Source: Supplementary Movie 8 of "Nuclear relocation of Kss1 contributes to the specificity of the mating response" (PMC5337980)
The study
The author films living budding yeast (Saccharomyces cerevisiae) treated with mating pheromone (α-factor) and follows where Kss1 is in the cell, using mutants and inhibitors of the mating pathway. Kss1 and Fus3 are the two MAP kinases activated by pheromone.

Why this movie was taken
It tests the role of Kss1's own kinase activity when Fus3 is missing. The cells are fus3∆ and carry Kss1-as-YFP, an analog-sensitive Kss1 that the drug NAPP1 can inhibit. NAPP1 (5 µM) was added 20 to 30 min before pheromone; a companion movie shows the DMSO control. α-factor (1 µM final) was added at time 0. Three panels show the same field: left, brightfield; middle, a CFP-tagged histone marking nuclei (cyan); right, Kss1-as-YFP (yellow, display range 100-900). Widefield fluorescence, 40X oil objective, 30 °C. The printed clock runs from -3 to +14 min over 18 frames, so about 1 min per frame. No scale bar is shown.

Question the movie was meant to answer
With Fus3 absent and Kss1 inhibited, how is Kss1 distributed between nucleus and cytoplasm before and after pheromone, and does that distribution change?

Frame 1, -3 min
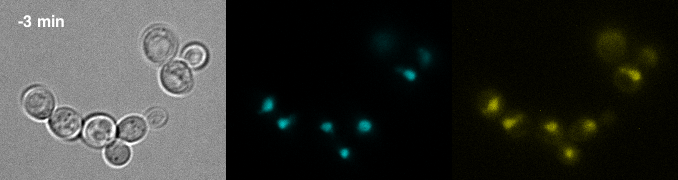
These are budding yeast cells poised to detect a mating partner. In wild-type cells, α-factor binds the receptor Ste2 and frees Gβγ, which recruits the scaffold Ste5 to the membrane. The kinases Ste20, Ste11 and Ste7 then act in turn to activate the MAP kinases Fus3 and Kss1, leading to Ste12-driven transcription, cell-cycle arrest and polarized growth. Here Fus3 is deleted and NAPP1 should already be blocking Kss1-as catalysis. Ste7 could still phosphorylate Kss1, but neither MAP kinase should be able to phosphorylate its targets. The experiment therefore asks whether Kss1's location responds to pheromone without that activity.

Three minutes before α-factor, Kss1 is concentrated in the nucleus: in the sharply focused cells its brightest signal coincides with the histone marker, with a weaker cytoplasmic pool. So nuclear enrichment needs neither Fus3 nor, if inhibition is effective, Kss1 activity. Other work shows that Kss1 binds Ste12 and its repressors Dig1/Dig2, which probably helps hold it there. Two cells in the upper cluster have blurred nuclei and lie out of focus, so their diffuse Kss1 says little. The cells are round, without mating projections, and one carries what looks like a bud without visible histone, as expected before nuclear division.

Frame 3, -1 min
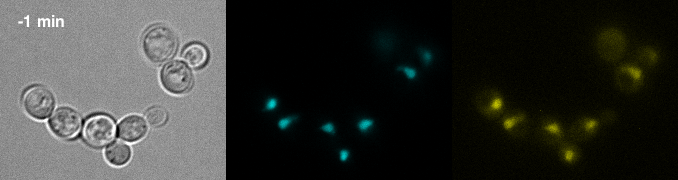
Kss1 holds a steady nuclear-enriched distribution through this last stretch without pheromone. In every sharply focused cell its peak stays on the histone marker, with no clear shift into the cytoplasm. Individual molecules probably still shuttle, with import and nuclear binding balancing export. This gives a stable baseline for judging any later redistribution.

The nuclei themselves keep moving and deforming. Several have tapered chromatin extensions, and in the clearest cases Kss1 follows the same outline, so its elongated signal reflects nuclear shape rather than leakage. In the focused cell of the upper cluster, the curved nucleus borders a round region low in Kss1, probably a vacuole pressing against it. The budded cell's nucleus goes from round to elongated toward the bud over two minutes. Microtubule pulling before division could do this, but so could ordinary nuclear rocking or rotation, and no histone has entered the bud.

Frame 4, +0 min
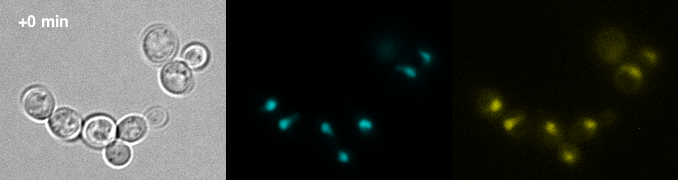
Kss1 is still concentrated in the nucleus as α-factor is added, so this frame is effectively the end of the baseline. In other work, receptor and G-protein activation take seconds to about a minute, and a sensor of Fus3/Kss1 activity responds within about three minutes (PMC4521377). The pathway has probably had little time to act, and an unchanged pattern cannot yet be read as failure to respond. The cells also show no new polarized growth, which would take far longer.

The smaller, previously blurred cell in the upper cluster now has a sharper nucleus, and its Kss1 signal peaks on the histone marker. Its earlier diffuse appearance was therefore at least partly a focus effect, and it joins the nuclear-enriched majority.

The budded cell's nucleus has turned within a minute: it is still slightly elongated, but no longer points at the bud. That swing favours ordinary rocking or rotation over sustained spindle pulling. The bud still lacks visible histone and has only faint Kss1 signal, consistent with a cytoplasmic pool.

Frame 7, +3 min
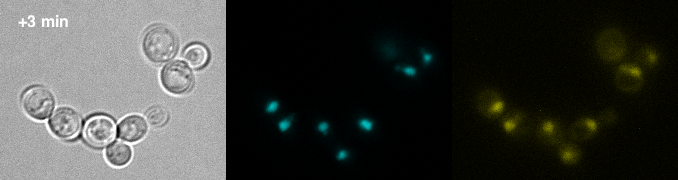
Kss1 begins to leave the nucleus within two to three minutes of pheromone, although most nuclear enrichment remains. The nucleus-to-cytoplasm ratio falls from about 5.2 to 4.4 in the second cell of the row, from 4.4 to 3.6 in the central cell and from 3.7 to 2.7 in the small cell below the row. Cytoplasmic signal holds steady or rises slightly, so bleaching, which should dim both compartments, cannot explain the fall. Part of the softening in the small cell is focus, because its histone blurs too. Across the cells, however, Kss1 relative to histone is already down by about 15%. The budded cell changes least, and no bright patch forms at any cell edge.

In other work, a sensor of Fus3/Kss1 activity responds within three minutes of α-factor (PMC4521377), so Ste7 has probably begun phosphorylating Kss1. The timing suggests that this upstream step can loosen nuclear retention without Kss1's own catalysis, perhaps by weakening its binding to Ste12 and Dig1/Dig2.

The nuclei keep remodelling: the crescent beside the presumed vacuole bends, then becomes more compact with a small protrusion. This resembles baseline movement, so it need not be a pheromone response. The bud still lacks histone.

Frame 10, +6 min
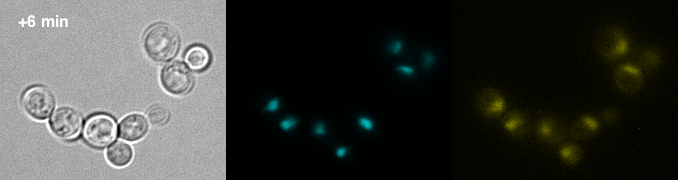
Kss1 loses more of its nuclear enrichment by six minutes into pheromone, yet still peaks over the nucleus. The ratio to cytoplasm falls to about 3.1 at the far end of the row, 3.5 in the next cell and 2.9 in the central cell, each roughly a third below its baseline. Their histone peaks also soften, so focus contributes, but Kss1 falls more than histone: relative to the histone marker it is down by about a fifth. Cytoplasmic signal does not fall with it, which again argues against bleaching and for partial net exit. The small cell below the row shows the same loss while its histone is nearly as sharp as at the start.

Focus alone explains two other cells. In the large cell of the upper cluster, the histone marker sharpens and a Kss1 peak emerges with it. Its small neighbour does the reverse, both signals blurring together.

Kss1 exit therefore seems able to begin when neither MAP kinase should be active, probably through Ste7 acting on Kss1. Whether the block limits how much leaves needs comparison with DMSO-treated cells. The flattened nucleus against the presumed vacuole still carries a matching Kss1 arc, and no cell has formed a projection.

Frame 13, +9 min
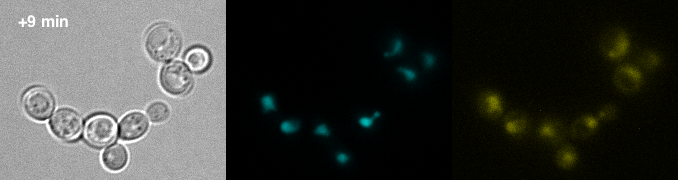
The budded cell starts passing its nucleus into the bud. Its chromatin lies across the mother–bud axis at +6 min, sends a fine point into the neck by +8 min, and by +9 min has a small histone spot just beyond the neck, joined to the main mass. That spot holds only about 15% of the cell's histone signal. Spindle forces are probably pulling it through, either in early anaphase or as the nucleus squeezes in before division. Pheromone arrests cells in G1, so a cell already past Start would be expected to continue. The bud also comes into better focus, which may help reveal the spot.

Kss1 enters with the chromatin: a weak spot accompanies the histone, while its main peak stays in the mother nucleus. In the other row cells, the early loss of nuclear Kss1 has levelled off, with ratios to cytoplasm staying near 3.1–3.3, below baseline but well above an even distribution. Pheromone seems to have shifted Kss1 to a new, less nuclear balance rather than emptying the nucleus. Contrast around the presumed vacuole keeps softening, but the histone dims there as well, so focus probably accounts for much of that cell's further change.

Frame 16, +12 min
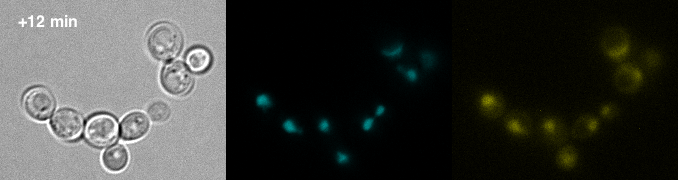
The budded cell moves much more of its chromatin through the neck. The bud-side share of the histone signal grows from about 15% at +9 min to 25% at +11 min and a bit over a third at +12 min, while the mother mass narrows and shrinks by a similar amount. The two lobes are joined by a faint bridge. Anaphase is the likely process, but the split is still uneven and the lobes are close, so an hourglass-shaped nucleus straddling the neck remains possible. Budding yeast divide within an intact nuclear envelope, so soluble nuclear Kss1 can move with the chromatin. A distinct Kss1 spot now overlaps the bud lobe, showing nuclear enrichment on both sides of the neck. Pheromone has not visibly stopped this division, as expected for a cell past Start.

Kss1 otherwise holds its reduced nuclear enrichment twelve minutes into pheromone. The cell at the far end of the row regains a compact peak, but its ratio to cytoplasm is only about 3.4, still below its baseline near 4.6, so the early exit has not reversed. In the large upper cell, Kss1 follows the histone crescent as it shifts around the presumed vacuole. The small cell below the row stays softly nuclear-enriched.

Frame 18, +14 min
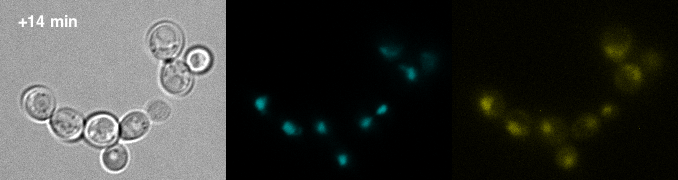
The budded cell completes a nearly equal partition of its chromatin as the movie ends. The bud lobe's share of the histone signal rises from a bit over a third at +12 min to almost half at +14 min, and the lobes move about 15% further apart, with the bud lobe deeper in the bud. The mother lobe dims while total histone stays almost constant, so its chromatin has moved across. The equal split strengthens the case for anaphase, though the spindle is unlabelled. Kss1 shifts with it, weakening over the mother lobe and strengthening over the bud lobe.

In the other focused cells Kss1 still peaks over the nucleus, at about 3–4 times the cytoplasm. Fourteen minutes of pheromone have produced an early, partial loss of nuclear Kss1, about a fifth relative to histone, that has largely persisted. Blocking Kss1 catalysis without Fus3 therefore does not fully hold Kss1 in the nucleus. Phosphorylation by Ste7 may suffice to release part of it, while the rest may need active MAP kinase acting on partners such as Ste12 or Dig1/Dig2. Incomplete inhibition could also allow some exit. The size of any requirement for activity rests on comparison with DMSO-treated cells.

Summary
In wild-type yeast, α-factor acts through receptor, Gβγ, Ste5 and the Ste20-Ste11-Ste7 cascade to activate Fus3 and Kss1, leading to Ste12-driven transcription and arrest. Here Fus3 is absent and NAPP1 should block Kss1-as, so Ste7 could phosphorylate Kss1 but Kss1 should not act on its targets.

From -3 to 0 min, Kss1 was steadily concentrated over the histone marker in focused cells. Between about +2 and +5 min it partly left the nucleus: in the row cells the nucleus-to-cytoplasm ratio fell from about 4.4–5.2 to 3.1–3.4, while cytoplasmic signal did not fall. It then levelled off, still nuclear-enriched at +14 min. No cortical patch appeared. Focus changes account for the swings in two upper-cluster cells.

One budded cell began passing chromatin through its neck at +8 to +9 min and had two nearly equal, bridged lobes by +14 min, probably in anaphase. Kss1 accompanied the chromatin. No cell formed a mating projection, which is expected so early.

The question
Without Fus3 and with Kss1 inhibited, Kss1 is nuclear-enriched before pheromone and does redistribute afterwards: rapidly, partially and without emptying the nucleus. Relative to histone, nuclear Kss1 excess fell by about 20% in the median of seven cells (compare 0 with +6 min).

The companion movies help interpret this. Cells lacking Ste5 show no consistent fall, so imaging alone does not produce it. DMSO-treated cells show an earlier, deeper fall of about 35% by +3 min, and uninhibited fus3∆ cells fall by about 30–35%. Inhibition therefore seems to damp exit rather than abolish it. That difference is tentative: there are only four DMSO cells, one behaves like the inhibited cells, and simple nucleus-to-cytoplasm ratios fall by similar fractions in both. Focus also drifts, and incomplete inhibition is untested. More cells and a kinase-activity reporter are needed.

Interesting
First, Kss1 exit starts when neither MAP kinase should be active. Ste7 phosphorylation may itself release Kss1 from nuclear partners, or residual activity may suffice. I am confident of a partial fall, not of its cause. A Kss1 that Ste7 cannot phosphorylate, and a higher NAPP1 dose, would separate these.

Second, the budded cell divides its chromatin during pheromone exposure (+9 to +14 min). It may have been committed past Start; Fus3 normally phosphorylates Far1 to arrest cells in G1 (PMC12187013), so its loss could also matter. Uninhibited fus3∆ cells in a companion movie also divide their chromatin, so NAPP1 is not needed for this. Filming FUS3 cells beside these with a Whi5 marker would test it.

Third, nuclei bend and taper within minutes, even before pheromone, with Kss1 following their outline; one curves around a presumed vacuole. Reshaping is clear, its cause uncertain: vacuole pressure or microtubule forces. Vacuole and envelope markers, plus nocodazole, could distinguish these.

